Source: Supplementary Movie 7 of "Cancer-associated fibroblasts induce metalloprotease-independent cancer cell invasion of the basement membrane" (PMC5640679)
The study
The authors grow human colon cancer cells on one side of a decellularised mouse mesentery, used as a model basement membrane, and fibroblasts from patients' colon tumours (cancer-associated fibroblasts, CAFs) in type I collagen gel on the other side. They ask whether and how the fibroblasts affect the interaction of cancer cells with the membrane.

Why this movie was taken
It is the side view (y/z reslice) of the later period of live co-culture, without drugs. HCT116 cancer cells express cytoplasmic GFP (green); CAFs from patient 1 carry a vital membrane dye, DiI (red); the mesentery is seen by reflected light (blue to cyan band). Cancer cells were plated above the band and CAFs below it. Single panel, two-photon microscopy, z step 1 µm. Imaging began after 5 days of co-culture and lasted about 45 h, one stack every 15 min; the printed clock counts hours from the start of imaging. No scale bar is visible in the frames seen.

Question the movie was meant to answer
How do the cancer cells, the CAFs and the mesentery between them behave over this period, in position, shape and continuity?

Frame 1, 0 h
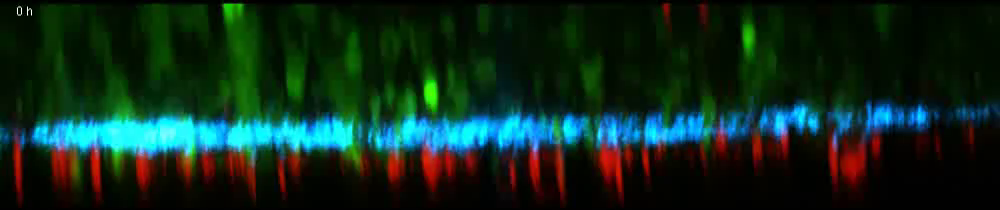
A basement membrane, a thin sheet built mainly of laminin and type IV collagen, normally keeps epithelial cells apart from the stroma, and a carcinoma becomes invasive when its cells cross it. Here the decellularised mesentery plays that barrier, with HCT116 colon cancer cells above and CAFs below. In other systems, CAFs help invasion by secreting proteases, by pulling on matrix through ROCK-driven actomyosin contractility (PMC2816649), or by sending soluble signals. This drug-free recording can show whether the barrier shifts, thins or opens and who crosses, but cannot by itself separate those mechanisms.

After five days of co-culture, the cancer cells form a deep, multilayered population on the membrane, their GFP signal uneven from cell to cell. The DiI-labelled CAFs lie against its underside at many points, and several long processes already carry a reflective strand at their upper ends, so some are probably pulling matrix down from the start. The mesentery still separates the two populations along most of its length, but its reflection is patchy, with a few narrow interruptions. Some GFP already lies within and below the band, so a few cancer cells have probably begun to breach it. Axial blur stretches cells vertically, and weak reflection need not mean a hole, so these sites need following over time. Sparse DiI far above the membrane may be CAFs that crossed, or shed dye.

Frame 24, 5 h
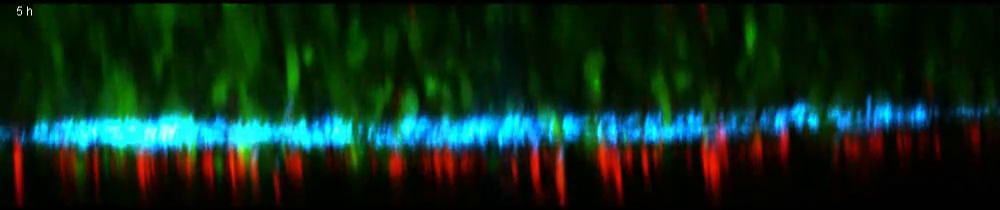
The CAFs are the most mobile part of the system over these five hours, and where one lets go, the membrane above it recovers. Toward the thin end of the mesentery, a bulky CAF body hanging below it fades within about two hours, and a long neighbouring process follows between 3 and 4 h. The reflective strand on that process fades with it, and the band directly above brightens by about half. This pairing suggests that the CAF had been drawing matrix down and released it, though a cell leaving this slice and taking its own reflection away could contribute. Shorter DiI-positive profiles then lie close under the membrane. Elsewhere, a CAF cluster builds up and reaches into the band.

Most of the mesentery keeps its shape and main interruptions, so no lasting breach has clearly formed or widened. Thin reflective strands also rise slightly above it at two sites, one at the foot of an elongating cancer cell, perhaps local pulling from the cancer side.

Cancer cells rearrange above. GFP persists in the same gaps and among the CAFs below, where its area grows modestly, supporting early breaching rather than flicker.

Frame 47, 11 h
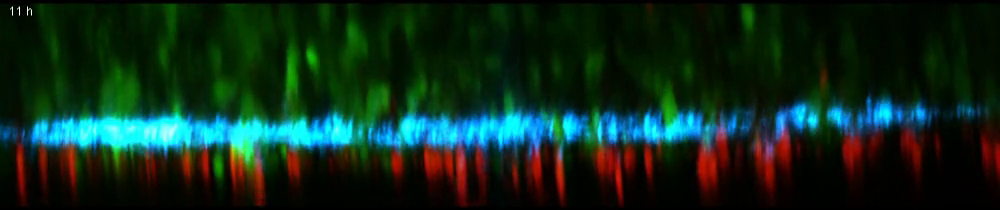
CAFs pull on the membrane at several sites, each drawing a reflective strand toward its upper end. Near the thin end, a CAF process comes into view at 6 h and enlarges with its strand through 8 h; by 9 h both have largely gone and the band above brightens again, which fits a cell letting go and the matrix springing back. A second CAF settles nearby from about 7 h; its strand strengthens to 11 h while the weak stretch above loses about 40% of its reflection. Under the thick part, a third CAF brightens from 6 h beneath a strong strand, yet the band there dims only by about a tenth, as expected if more matrix resists. This coupling suggests adhesion and actomyosin traction, but a strand could instead be collagen bundled by the CAF, or reflection from the cell itself.

At the thin end, GFP strengthens within an existing gap and reaches its lower side, so a cancer cell is probably pushing into it. The gap has not clearly widened. DiI appears just above it from 8 h and stays, perhaps a CAF fragment or a crossing CAF.

Most of the mesentery holds its position while CAFs regroup beneath it, so deformation is local.

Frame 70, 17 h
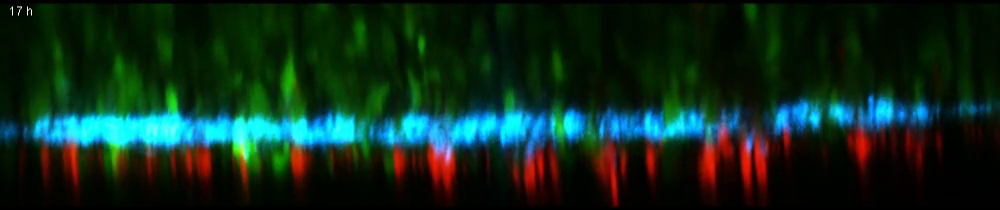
CAFs now hold the membrane's thinner part under sustained tension, and it thins or parts above them. Two neighbouring CAFs there become stronger and more sharply defined from 12 to 13 h, with reflective material capping their upper ends below the band's level and keeping roughly that position to 17 h. Over 11 to 13 h the weak patches above them join into one wider, faint stretch with less than half the reflection it had at 5 h, and it stays that faint while the membrane alongside does not dim. Stable adhesions loaded by actomyosin would explain this, though tilting of the sheet would also dim it, and proteolysis could have weakened it. The bulky CAF next to them dwindles to a short process. In the middle of the membrane, CAFs gather into two compact groups, each with reflective material growing at its top.

GFP still spans the nearby gap and reaches its lower side without clear widening, so entry looks slow. The DiI above it disappears after 15 h, leaving a crossing CAF unproven. Elsewhere below the membrane, one GFP profile fades and another appears, suggesting that cancer cells there are mobile or leaving the slice.

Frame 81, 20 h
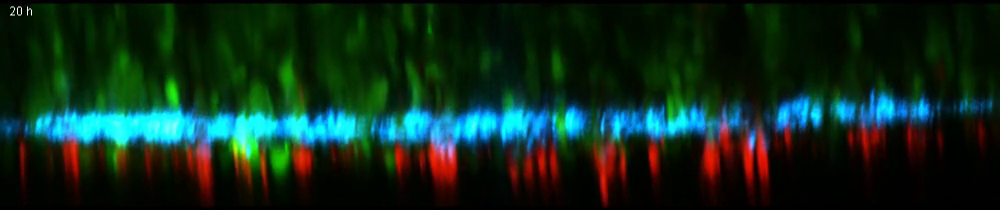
Strong traction now appears at a new spot under the membrane's thick, strongly reflecting end. A CAF there holds a steady position until about 18 h, then between 19 and 20 h lengthens away from the membrane while reflective material spreads down over its upper end. The band directly above looks dimmer and stretched, losing about a seventh of its reflection. A CAF that stays attached while contracting or pulling back into the collagen would do this, though reflection from the cell or bundled collagen could contribute. The band is still continuous there, so this is probably strain rather than rupture at 20 h.

The paired CAFs under the thinner part keep their reflective caps beneath the faint stretch, supporting sustained tension. The two mid-membrane groups now differ: the one nearer the thick end keeps its cap, whereas the other loosens into separate profiles and loses much of its cap, consistent with release.

Among CAFs below the membrane, one cancer cell becomes a brighter, more compact GFP profile by 20 h, strengthening the case that HCT116 cells are already through. No new crossing is visible; the bright cancer cell above the thick end stays on top.

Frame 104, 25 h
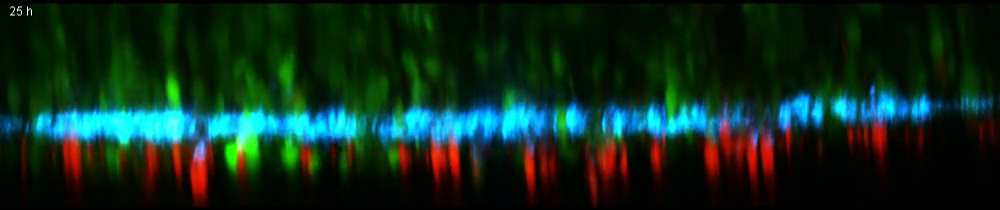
Sustained CAF traction now partly opens the membrane under its thick end. Between 20 and 21 h the CAF broadens and the reflection above it drops to about 70% of its starting level; it then holds nearly steady, easing to just over 60% by 25 h. The material drawn down condenses into a compact cap on the cell. A fast drop followed by a plateau fits a sheet stretched to a new balance between pull and resistance. Actomyosin pulling through adhesions probably thinned or parted it, although proteolysis may have weakened it first. Reflection still crosses the stretch, so some membrane probably remains, and a tilted sheet would also look dimmer.

No clear cancer-cell column fills this stretch. Next to it, GFP expands on one side of a CAF process from 21 to 23 h, so by 25 h cancer cells flank that process under the membrane. Across the slice, GFP on the stromal side now covers about half as much area again as at 20 h, so invasion is gathering pace, or cells are moving in from outside this slice. The paired CAFs under the thinner part keep their caps, and an old mid-membrane interruption dims slightly.

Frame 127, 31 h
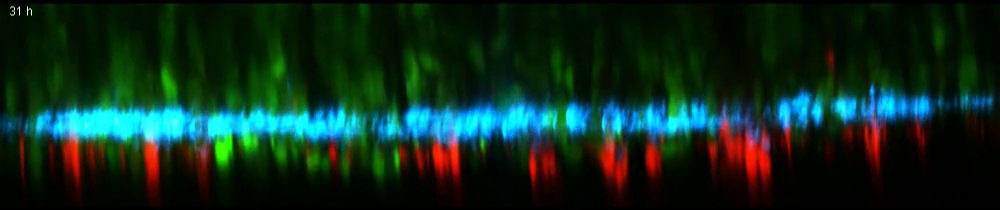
The CAF that pulled on the membrane's thick end now lets go, and the membrane above it recovers in step. Its body and cap hold until about 28 h and fade together to a faint remnant by 31 h, so it has detached, retracted or left this slice. Over the same hours, reflection above climbs from about 60% to 85% of its starting level. This close coupling fits mainly elastic recoil; the missing part could be incomplete return or lasting weakness.

No cancer cell clearly enters this site. Beside it, a GFP streak runs through the band to the cell below, so a cancer cell probably spans the membrane there. In an old, narrow mid-membrane interruption, GFP forms a continuous column from above the band to below it by 29–31 h, again consistent with a spanning cell. The CAF process beside the first streak fades while GFP stays, and more GFP profiles spread along the underside, enlarging the GFP area there by roughly 40%. Invasion thus continues as this pull relaxes.

Traction sites turn over: a mid-membrane CAF cluster compacts by 28–29 h, while the CAFs under the thinner part merge into a broad mass, still capped. DiI reappears above the thin end from 29 h; crossing remains unproven.

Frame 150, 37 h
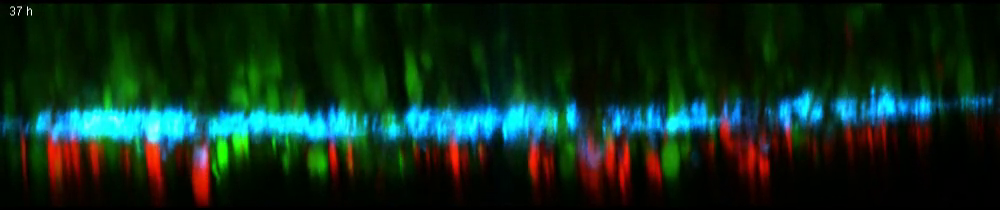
CAF pulling recurs under the membrane's thick end and turns an old mid-membrane interruption into a wide break. At the thick end, reflection has returned to about 90% of its starting level by 33 h. A reflective cap gathers again from 34 h, a DiI-bright CAF body fills in beneath it from 36 h, and by 37 h the band there falls to roughly half. The same or another CAF may be pulling; failure at the same place suggests a local weak point.

Mid-membrane, a narrow interruption seen since 0 h widens about threefold as its edge loses most of its reflection between 34 and 36 h. Over the same two hours, reflective material slopes down toward a faint CAF beside a cluster. Displacement together with opening favours traction tearing the sheet, without excluding proteolysis.

Under an older weak stretch between these sites, a cancer cell lengthens deep into the CAF compartment by 33–35 h, then is lost from view by 36 h, showing how far HCT116 cells now reach. Beside the thick-end site, one extends a thin process along the CAF. GFP flanks the new break, and another profile strengthens nearby under the membrane. The CAF mass under the thinner part shrinks and breaks up, yet the membrane above stays faint, consistent with lasting damage.

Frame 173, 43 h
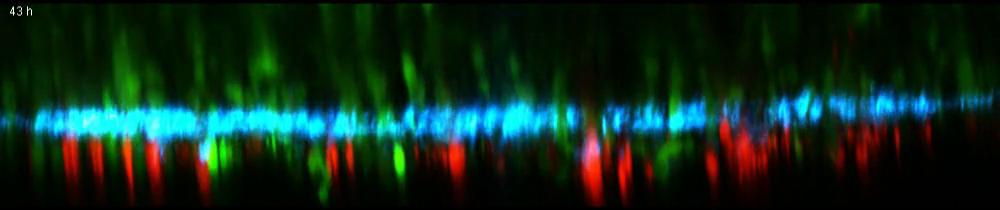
CAFs stay engaged at both sites, but only the mid-membrane break stays fully open. At the thick end, the pulled-down matrix condenses into a cap about half as bright again, while reflection in the stretched membrane above climbs from about half to 80% of its starting level. The sheet thus partly closes over a CAF that is still attached, so the cap may now hold matrix gathered by the cell rather than report rising tension. A third CAF nearby gains its own reflective strand. The nearest cancer cell lies against cap and CAF from about 41 h as GFP farther along fades; it may migrate along the CAF, or neighbours may be leaving the slice.

Mid-membrane, a CAF becomes a bright, elongated cell from 41 h, and its capped upper end reaches into the break by 43 h. The break persists, consistent with sustained traction, but the CAF may also be entering it.

Below an older weak stretch, a cancer-cell profile that had dimmed brightens strongly from 39 h and stays. Nearby, another extends deeper into the CAF compartment by 43 h, supporting invasion beyond the membrane. Overall, GFP area on the stromal side has levelled off. CAFs under the thinner part regroup into a broad mass beneath the still-faint stretch.

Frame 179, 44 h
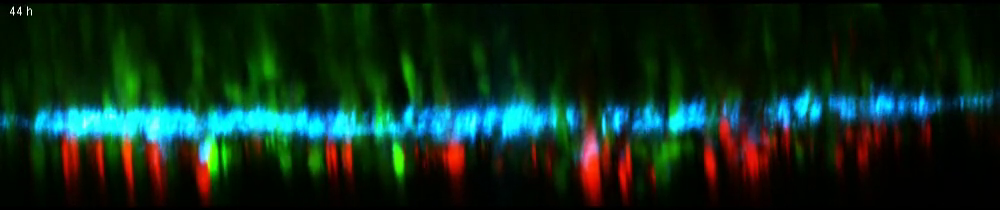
The CAFs keep their hold on the membrane to the end of this interval, while a cancer cell already on the stromal side changes shape or position within about an hour. At the thick end, the CAF, its cap of drawn-down matrix and the adjoining cancer cell stay together under a membrane that still has about four-fifths of its starting reflection. Mid-membrane, the elongated CAF still reaches into the break, which remains open at the same width. Tension and resistance therefore seem roughly balanced at both sites.

Between these sites, the cancer cell that had reached deep among the CAFs loses its lower extension by about 44 h, while GFP appears beside it under the membrane, toward the thick end. Its deeper reach was therefore brief: the cell probably retracts a protrusion and moves sideways, or leaves this slice.

The CAF mass under the thinner part loosens slightly, and the faint stretch above it persists. Most of the membrane remains in place, so disruption stays local even though many cancer cells now lie beneath it. No new crossing is visible, and proteolysis remains untested here.

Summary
The mesentery acts as a basement-membrane barrier between HCT116 cells above and CAFs below, and CAFs appear to deform it by pulling. At 0 h it is largely continuous but patchy; some CAF processes already carry drawn-down reflective material, and a few cancer cells probably lie within or below it. When one such CAF leaves by 4 h, the membrane above brightens again. Three sites then change most. The thinner part loses over half its reflection above two capped CAFs (5–13 h) and stays faint. The thick end falls to about 60% (25 h), recovers as its CAF fades (31–33 h), falls to half by 37 h, and is about 80% restored at 44 h. Mid-membrane, an old narrow interruption widens about threefold at 34–37 h and stays open. Meanwhile GFP on the CAF side increases severalfold, mostly between 12 and 36 h, then levels off. Most of the membrane stays in place. Matrix displacement together with opening favours actomyosin traction, but proteolysis was not tested.

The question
Partly answered. CAFs are mobile, turn over beneath the membrane and repeatedly accumulate drawn-down reflective material (0, 11, 25, 37 and 44 h). The mesentery keeps its overall shape but thins or opens locally: lastingly in the thinner part by 13 h and mid-membrane by 37 h, and largely reversibly at the thick end. Cancer cells remain mostly above, where GFP barely changes, but an expanding GFP area occupies the CAF side (25, 37 and 44 h), and some cells probably span the band (31 h). A complete crossing is never followed, and cells may enter this slice sideways. Weak reflection may mean a tilt or sparse fibres rather than a hole: in another movie of this study the mesentery is a fibre meshwork with dark spaces even where no CAF lies. Without CAF-free or drug-treated controls here, the movie cannot prove that CAF contractility causes the openings or the invasion.

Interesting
First, the membrane recovers as a CAF releases it at the thick end (25–33 h), yet stays faint in the thinner part after the caps weaken (37 h). Recoil may depend on membrane thickness or on how long it is loaded. I am fairly sure of the difference, less of its cause. Laser-severing CAFs, with labelled laminin and collagen IV, would test it.

Second, cancer cells accumulate below without clearly filling the new openings; some span old interruptions and others sit beside CAFs (25, 31 and 44 h). They may use existing weak points: in rat mesentery, macrophages pass through preformed portals in the basement membrane (PMC9613642). I am moderately sure of the pattern. Three-dimensional tracking would find the entry sites.

Third, sparse DiI appears above the membrane (0, 11 and 31 h), twice over the same thin-end gap. CAFs may cross too, but DiI can transfer to unlabelled cells (PMC10353338). I am unsure. CAFs with a genetically encoded nuclear marker would show whether whole cells cross.

